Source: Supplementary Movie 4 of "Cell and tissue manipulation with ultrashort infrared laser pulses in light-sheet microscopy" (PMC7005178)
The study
The authors couple a femtosecond infrared laser to a multiview light-sheet microscope (MuVi-SPIM), so that they can ablate, cauterize or photo-activate chosen regions of living Drosophila and zebrafish embryos while imaging them in 3D.

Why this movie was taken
It tests cauterization in a gastrulating Drosophila embryo expressing GAP43-mCherry, a membrane marker (grey). The embryo surface is unrolled as a cylindrical projection: ventral is in the middle, dorsal at top and bottom. Two panels show the same embryo at two depths below the vitelline membrane, labelled Z = 4 µm (left) and Z = 16 µm (right; the legend says 12 µm). The bright line on each lateral side is a cauterization. One was made at the interface between epithelium and vitelline membrane, the other deeper, about 20 µm from the surface. The printed clock runs from 00:00 to 18:00, apparently min:s, about 45 s per frame. The legend does not give the scale bar length; the related figure uses 100 µm.

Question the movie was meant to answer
How do the cauterized sites and the surrounding tissue behave over time, and does the depth of cauterization matter?

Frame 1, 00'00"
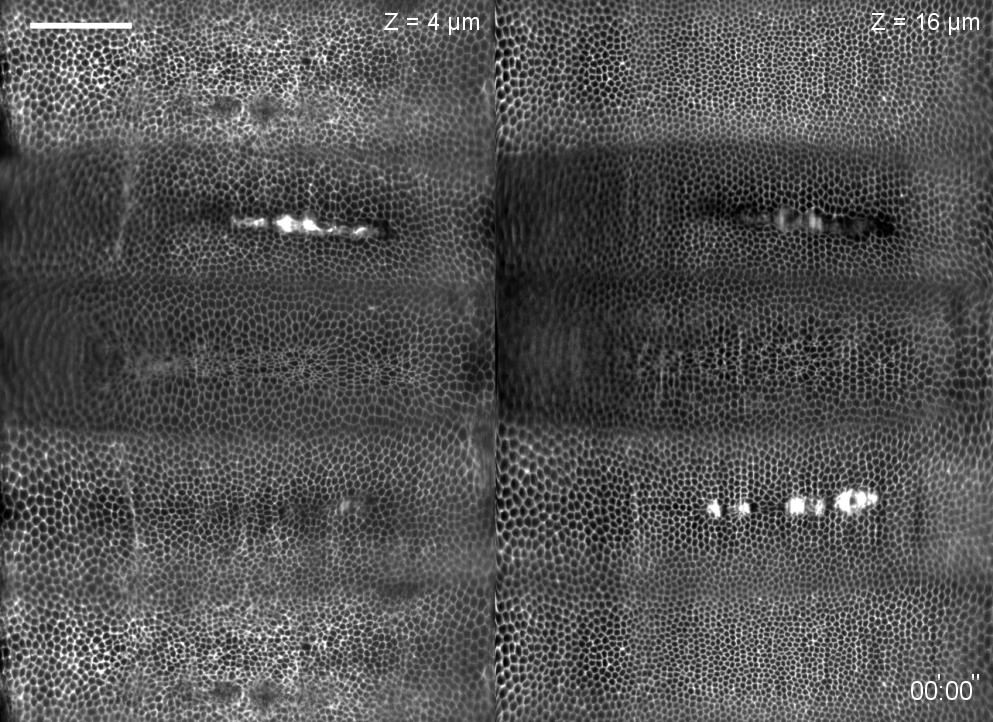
The early Drosophila embryo is a single sheet of tall epithelial cells around the yolk, enclosed by the rigid vitelline membrane, and GAP43-mCherry marks each cell's outline. In gastrulation, ventral mesoderm cells normally contract apical actomyosin. Adherens junctions transmit that pull, so the mesoderm folds inward while the lateral ectoderm slides ventrally and the germband then extends.

Here the ventral cells have begun constricting but have not yet invaginated: near the surface, small, crowded apices line the midline between larger neighbours, with no closed furrow. A fine line across both flanks toward the head is probably the starting cephalic furrow.

The two burns differ in depth. One flank carries intensely bright material at 4 µm, over a mostly dark strip at 16 µm, where cell outlines are lost or shadowed by the burn. The other flank shows bright clumps at 16 µm with only a faint spot above, and its surface cell mesh looks largely continuous. The brightness is probably burnt, autofluorescent or aggregated material rather than intact membrane.

The test is mechanical: a burn at the epithelium–vitelline interface might pin tissue to the shell, whereas a deeper one might leave it free to move. One frame cannot yet show either.

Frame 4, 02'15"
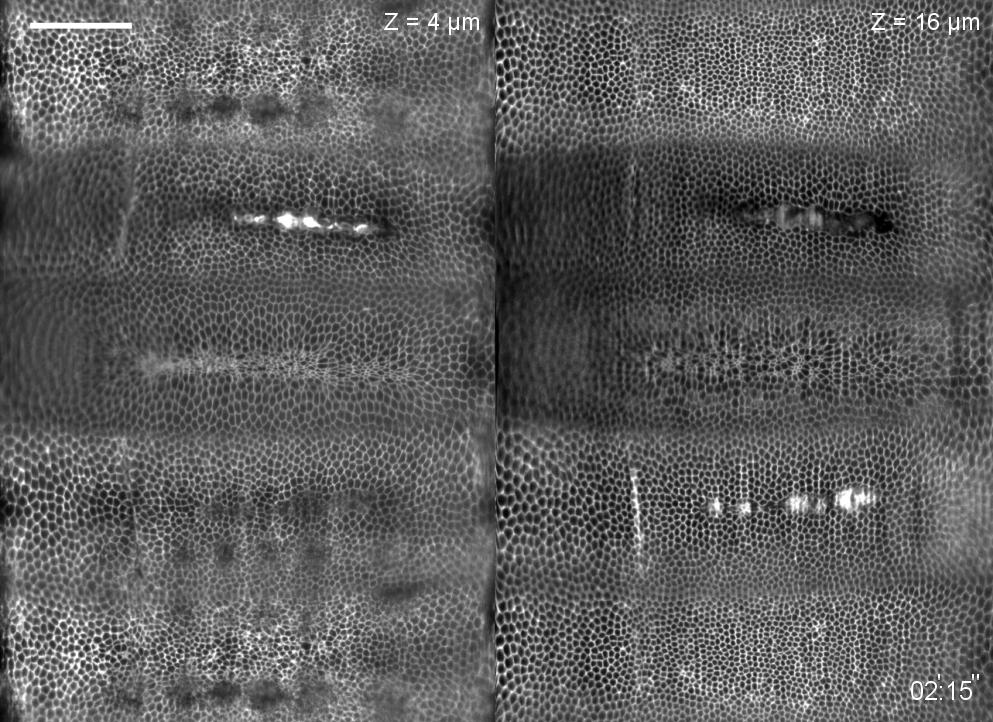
The ventral mesoderm is progressing from scattered to collective apical constriction. At 4 µm its apices have shrunk into a narrower, denser band along the midline, while the cells on either side have stretched toward it, as expected if junctions carry the actomyosin pull sideways. The midline is still not a closed furrow.

The line near the head now looks clearly like the cephalic furrow. On the deep-burn flank it brightened at 4 µm, then faded there as it sharpened at 16 µm, so the fold is moving inward. In other work, its initiator cells shorten along the apical-basal axis and drive the invagination (PMC12527948). The opposite flank shows only a faint line at 16 µm, so the fold may be shallower there.

Neither burn has moved more than about 3 µm, but the cells above the deep burn are losing their outlines. The faint spot there has gone from the 4 µm plane, and small smooth patches without cell borders have opened in the mesh. Those cells were probably damaged up to their apices, although local sinking of the surface could contribute. With so little lateral tissue flow yet, stillness cannot distinguish anchoring from absence of pull.

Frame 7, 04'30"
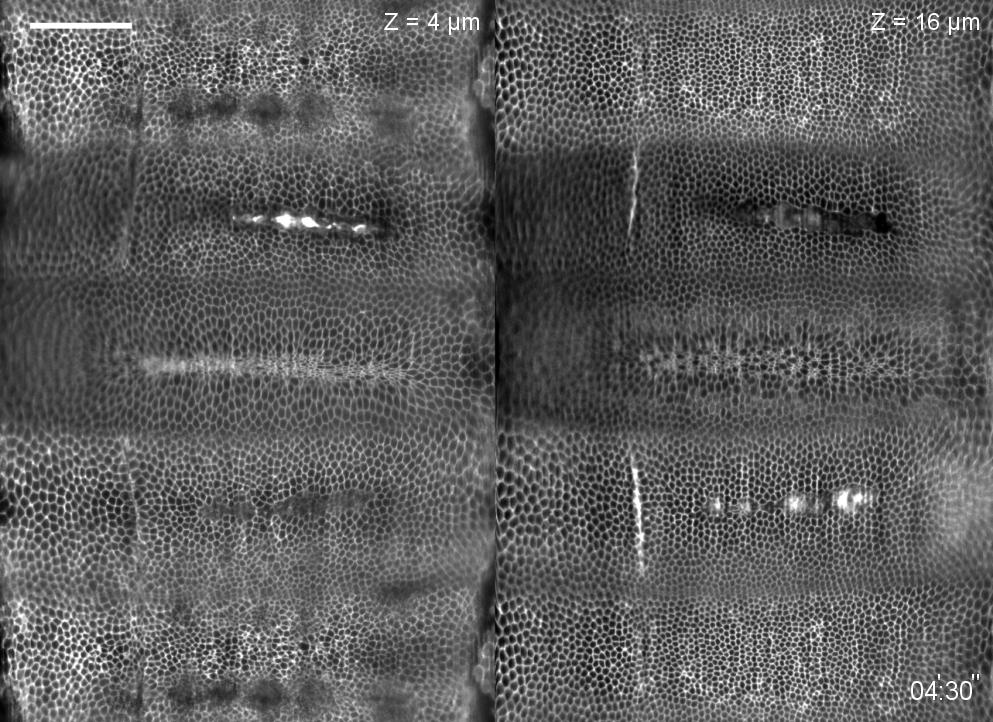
The mesoderm's apical constriction has become nearly continuous along the trunk. At 4 µm, the loosely packed apices that remained in the posterior half have shrunk, joining the dense anterior band into a narrow strip, and flanking cells are drawn out toward it. At 16 µm the midline cells remain much wider than their apices, consistent with wedging as cytoplasm is displaced basally. The apices are still in the surface plane, so tension is building ahead of deep invagination.

The cephalic furrow on the surface-burn flank has caught up: its line weakened at 4 µm while brightening at 16 µm. The side difference noted earlier was therefore mostly a delay of about two minutes, and a burn farther back does not block this fold. Large rounded cells appearing at the dorsal posterior edge may be pole cells starting to shift.

Both burns hold position, but the damage over the deep one is spreading at the surface. At 4 µm the smooth patches above it have enlarged and begun to join into a band, while its clumps at 16 µm shrink and the cells alongside keep clear outlines. The heated cells are probably losing their apical membranes. Cells beside the mesoderm have moved about 7 µm toward the midline since the start, against about 3 µm or less for either burn, so the pull seems to be absorbed largely by stretching near the midline and anchoring remains untested.

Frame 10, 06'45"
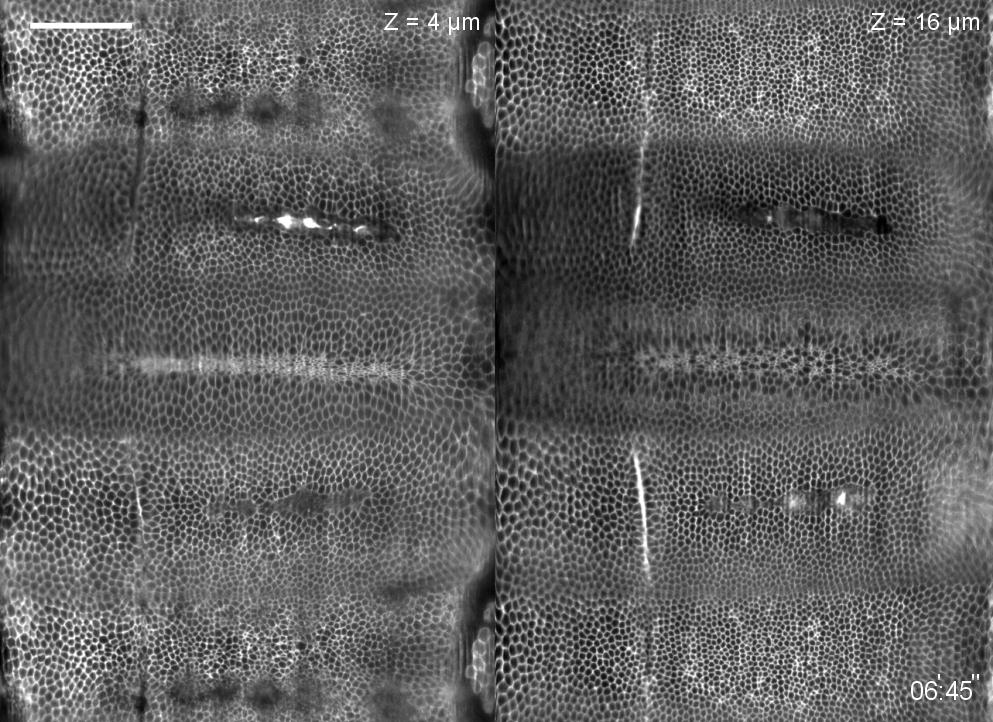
The posterior end is now changing fastest. Pole cells have become a distinct cluster on the dorsal side, supporting the earlier suggestion that they are shifting. On both sides of the cluster the epithelium has dropped out of the 4 µm plane, and on the surface-burn flank nearby cells are drawn out toward the gap. Probably the posterior midgut primordium beneath the pole cells is constricting apically and tilting dorsally, carrying them along.

The cephalic furrow keeps deepening: on the surface-burn flank it is a dark groove at 4 µm, and its bright line at 16 µm now reaches farther dorsally. The mesoderm only tightens slightly, its apices still at the surface.

The surface burn has stayed in place and the deep site has drifted only about 2 µm ventrally. The deep burn's anterior clumps have nearly faded at 16 µm, leaving patches without cell outlines, and the others have shrunk. A cross-section of the same embryo (Supplementary Movie 5 of the study) shows the deep material shrinking while its centre shifts about 5 µm inward, so it is probably both dispersing and sinking. The surface material dims too, more slowly, so some bleaching is possible. Anchoring is still untested, since flank cells have barely moved.

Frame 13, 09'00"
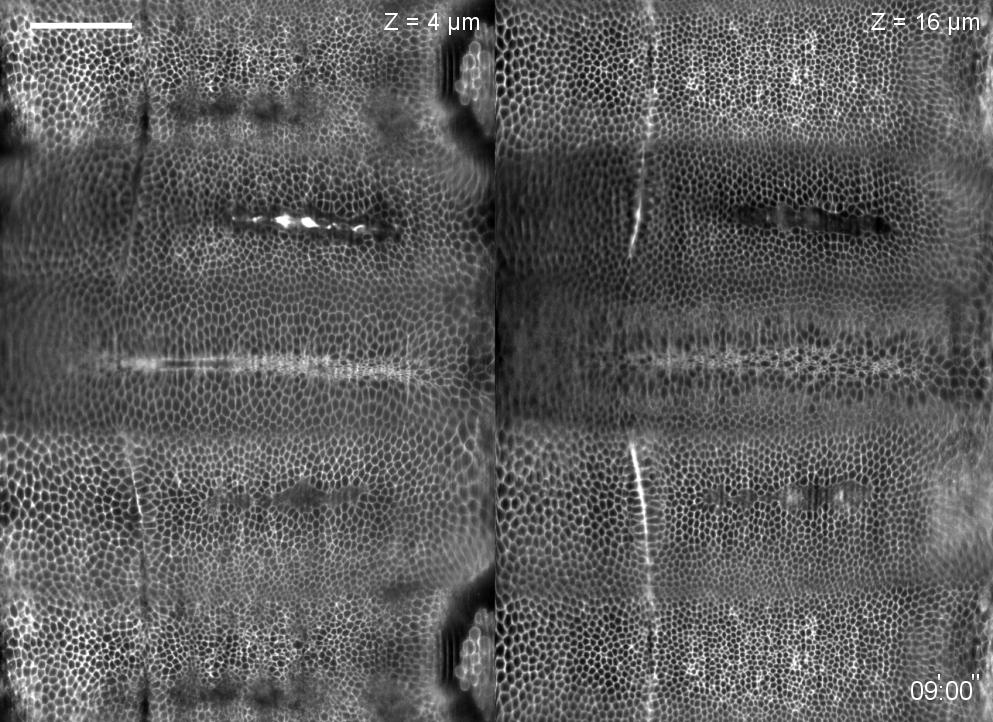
The mesoderm has begun to fold inward. At 4 µm, a narrow dark cleft with bright edges has opened along the midline in the anterior half of the constricted band, while posterior apices remain crowded at the surface. Constriction was tightest anteriorly, so the sheet probably buckled there first. In other embryos the furrow also starts away from the poles although constriction is uniform along the axis (PMC9187723), so embryo-scale tension and curvature may help set the site.

The cephalic furrow now reaches the dorsal side from both flanks. At 16 µm on the deep-burn flank, neighbouring cells are drawn out perpendicular to it, as expected if they are being pulled over its edge. The pole cells have moved toward the head dorsally and the gap around them has widened, which supports tilting of the posterior midgut plate.

The burns show a first clear difference: the deep-burn site has shifted about 6 µm toward the midline, less than a cell diameter, whereas the surface burn has stayed in place with a dark margin opening along its ventral side. This fits anchoring to the vitelline membrane but is too small to prove it. The deep burn's remaining clumps have mostly faded at 16 µm; smooth areas without cell borders lie in their place, while the cells around them stay orderly.

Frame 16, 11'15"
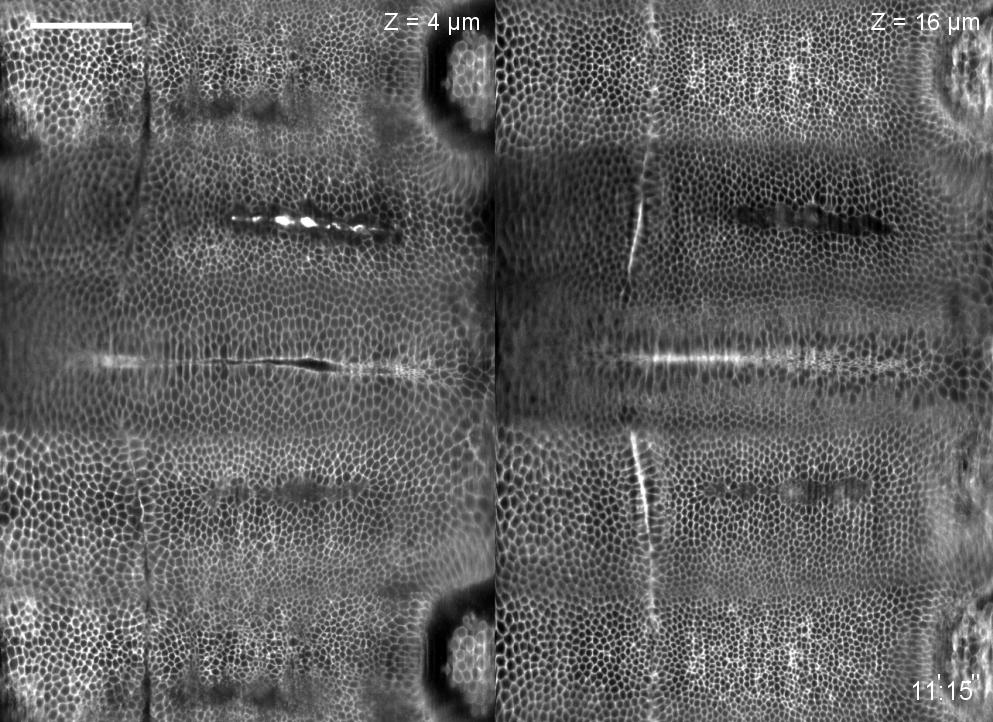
The ventral furrow is now invaginating and spreading along the midline in both directions. A second opening appeared farther back at 09:45 to 10:30 and has merged with the anterior cleft, so the fold did not simply advance from front to back. The anterior constricted apices have left the surface and reached 16 µm, where they form a bright, straight line; above them, the flanking cells have almost met. The cleft is now widest farther back, while the most posterior apices remain crowded at the surface. Internalization is much faster than the preceding constriction; in other work, folding past a transition point no longer needs actomyosin contractility (PMC8896829).

The pole cells have moved farther headward and now stand out at 16 µm too, consistent with the posterior midgut plate sinking into a cup. On the surface-burn flank, the cephalic furrow has lengthened ventrally.

This furrowing begins a real test of anchoring. The deep-burn site has shifted another 6 µm toward the midline, most of a cell diameter, at both depths and with its neighbours. The surface burn has stayed put, while cells nearest the furrow on its flank moved ahead of those beside the burn, stretching the strip between. This strengthens the case for attachment to the vitelline membrane, although unequal pull on the two flanks is not excluded.

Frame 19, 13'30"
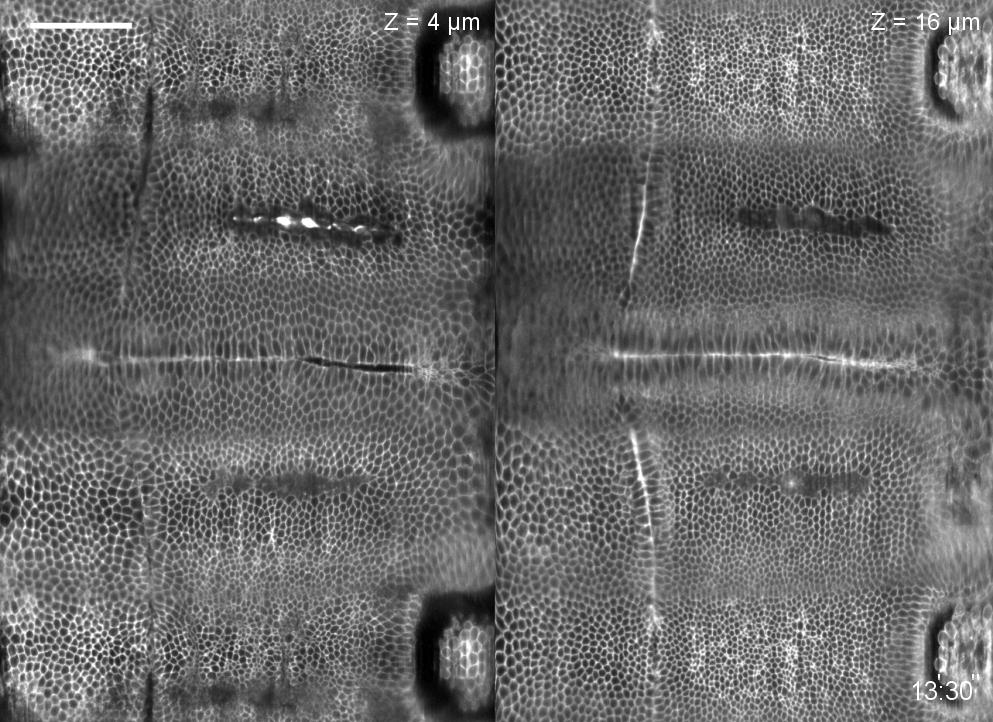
The mesoderm's folding has moved into the posterior trunk and also farther headward. At 4 µm the flanking cells have met over the anterior furrow as a thin seam, and the open cleft now reaches almost to the last crowded apices. At 16 µm the internalized apices form a nearly continuous line, bordered by ectoderm cells drawn out perpendicular to it, so the ectoderm is being pulled inward as it takes the mesoderm's place.

The deep-burn site has moved ventrally by about 9 µm, one more cell diameter, at both depths, while the surface burn remains fixed. The anterior furrow has shifted slightly toward the fixed side, as happens in other embryos when one flank is immobilized (PMC4846315). This strengthens the anchoring interpretation, with one burn per flank still the limit. A bright spot has sharpened within the deep burn at 16 µm; it may be burnt material returning to this plane or debris from dying cells.

Pole cells continue headward and now stand out at 16 µm within a surrounding gap, as the posterior midgut cup deepens. Ectoderm beside the posterior furrow has drifted 5 to 8 µm tailward while posterior dorsal tissue moved about 6 µm headward, probably the start of germband extension, which posterior midgut invagination helps to pull (PMC4636290).

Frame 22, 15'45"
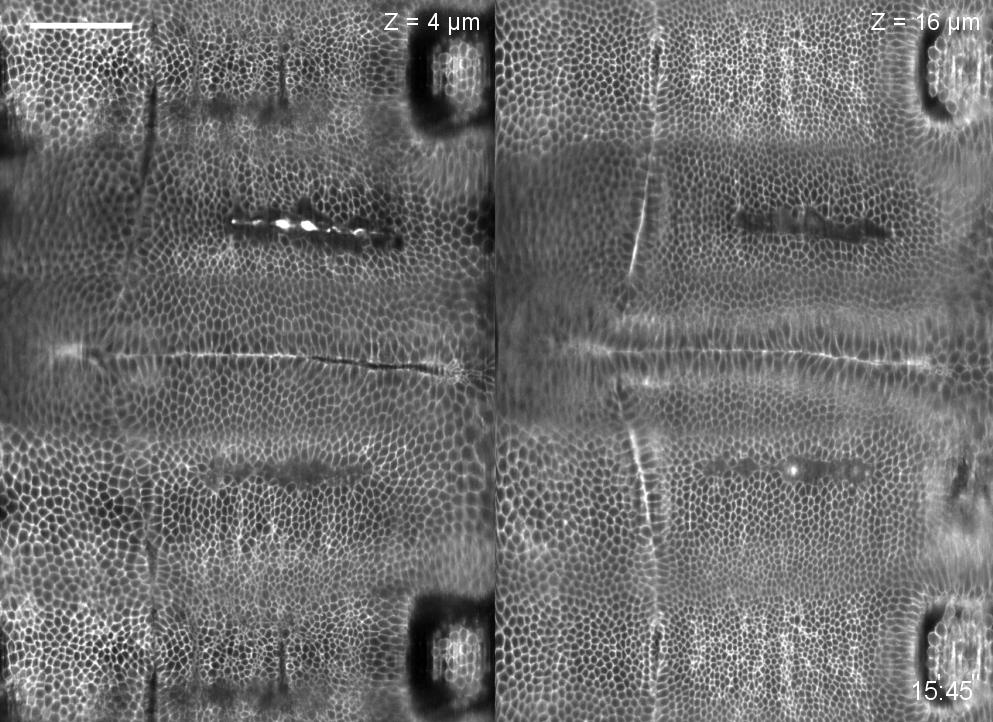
The mesoderm is now being internalized along nearly the whole trunk. At 4 µm the posterior cleft has narrowed as flanking cells close over it, and the last crowded apices lie farther toward the tail, carried by the tailward flow of the posterior ectoderm. At 16 µm the midline line has thinned and dimmed anteriorly, with ectoderm cells converging on it. The constricted apices have probably sunk below this plane.

The deep-burn site has moved ventrally by about 12 µm, its fastest interval so far, at both depths and alongside its neighbours. On the other flank the burnt surface material shifted only about 3 µm, but the cells beside it and the tissue beneath it at 16 µm slipped 5 to 7 µm ventrally, widening the dark margin on its ventral side. The tether therefore seems to hold the apical surface while the rest of the sheet strains past it. The anterior furrow has shifted slightly farther toward this side. The deep burn's bright spot has sharpened further, so bright material persists there.

On the dorsal side, a transverse groove between cephalic furrow and pole cells has become distinct at 4 µm, probably an early dorsal fold. The pole-cell cluster has moved headward and its outline at 4 µm has shrunk and blurred, as expected if it is sinking with the midgut cup.

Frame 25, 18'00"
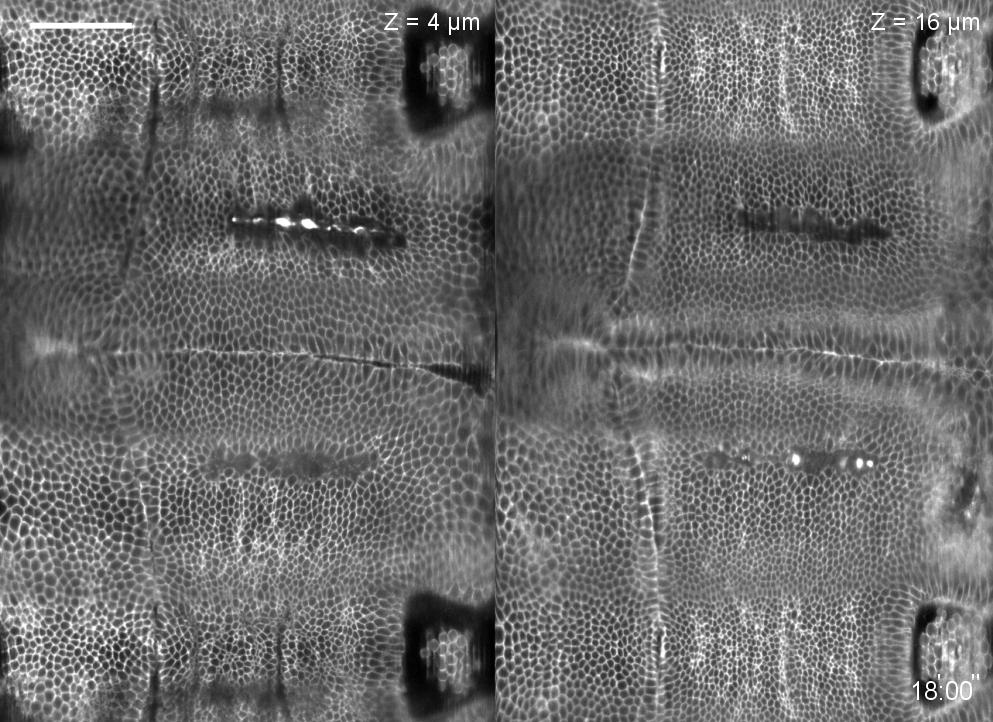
The mesoderm has now folded in at its posterior end as well. At 4 µm the last crowded apices have left the surface, and a wedge-shaped cleft opened quickly where they stood, while the anterior end of the fold extended headward. At 16 µm the midline line has dimmed further, consistent with the constricted apices sinking deeper.

The deep-burn site moved ventrally again, by about a cell diameter, whereas the surface burn stayed put and the furrow edged toward it. Depth therefore appears to matter: interface cauterization probably ties epithelium to shell, as the method does in other embryos (PMC4846315), while deeper damage leaves the tissue free to flow. Pinning did not stop invagination. The dark margin ventral to the surface burn has widened further, so the sheet may be tearing from the fixed scar, as reported after some fixations in that work. More bright spots have appeared in the deep burn at 16 µm, perhaps debris carried into this plane, and the smooth patch without cell outlines above it has enlarged.

The surface-burn flank's cephalic furrow groove has lengthened ventrally, a second, fainter dorsal groove is clearer, and pole cells continue headward. Ectoderm beside the posterior furrow moved another 7 to 9 µm tailward, so the germband has probably begun to extend.

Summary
The Drosophila gastrula folds a single epithelium by local contraction, with junctions carrying force to neighbouring cells. From 00:00 to about 06:45 the ventral mesoderm apices shrank into a dense midline strip while flanking cells stretched toward it; actomyosin, known from other work to drive this, was not labelled. The strip buckled in the anterior trunk by 09:00, and a second opening farther back merged with it by 11:15. The fold spread both ways, reaching the posterior trunk by 13:30 and the posterior end by 18:00 while its anterior end advanced about 80 µm headward. Flanking ectoderm met over the cleft and converged as the constricted apices sank.

The cephalic furrow deepened on both flanks by 04:30 and reached the dorsal side by 09:00. Pole cells were visible by 04:30, moved headward, and stood out at 16 µm from 11:15, consistent with a deepening posterior midgut cup. Transverse dorsal grooves were distinct by 15:45 to 18:00. Ectoderm beside the posterior furrow drifted 20 to 30 µm tailward after 09:00, probably early germband extension. From 09:00 the deep-burn site moved ventrally with its neighbours, while the surface burn stayed almost fixed.

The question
Depth appears to matter. Both sites moved less than 5 µm up to 06:45, when little lateral tissue was flowing. Between 09:00 and 18:00 the deep-burn site travelled about 35 µm, four cell diameters, toward the midline at both depths, whereas the surface burn's bright material shifted about 3 µm at most. Cells 30 to 60 µm ventral to the surface burn advanced only 10 to 12 µm, against 29 to 42 µm at the matching place on the other flank. Interface cauterization therefore probably ties epithelium to vitelline membrane, as in earlier work with this method (PMC4846315), and deeper damage leaves the sheet free to flow. The hold is mainly apical: late in the movie, tissue 16 µm deep slipped ventrally beneath the fixed burn. Neither burn blocked invagination, and neither site visibly healed.

The movie answers clearly how the two sites behaved, but only partly why. It shows one embryo, one burn per flank and no unburnt control, and the attachment itself is not visible.

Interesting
The ventral furrow drifted about 10 µm toward the surface-burn flank, mostly after 06:45, while dorsal tissue shifted up to 13 µm toward the free flank after 09:00. A whole-embryo rotation would have carried the surface burn and its neighbours along, and it did not. The furrow's position probably depends on both flanks yielding equally, as one-sided fixations showed (PMC4846315). I am fairly confident; swapping the burnt sides and tracking cells against unburnt controls would test it.

The dark margin on the ventral side of the surface burn opened by about 09:00 and widened through 18:00. The moving tissue may be tearing from, or sinking beside, a fixed scar; tearing off the wound is known from other fixations (PMC4846315). Confidence is moderate, because burnt material also shadows the tissue. Depth sections with a junction marker, and laser cuts to measure tension on either side, would distinguish these.

The deep burn's overlying surface lost its cell outlines first, from 02:15 to 04:30. Its bright material then mostly faded by 09:00, shifting about 5 µm inward in a cross-section of the same embryo, and bright spots appeared from 13:30. The damage may kill cells through their full height, with debris moving through the sheet. Confidence is low. Full-depth imaging with membrane-integrity and apoptosis reporters would test it.

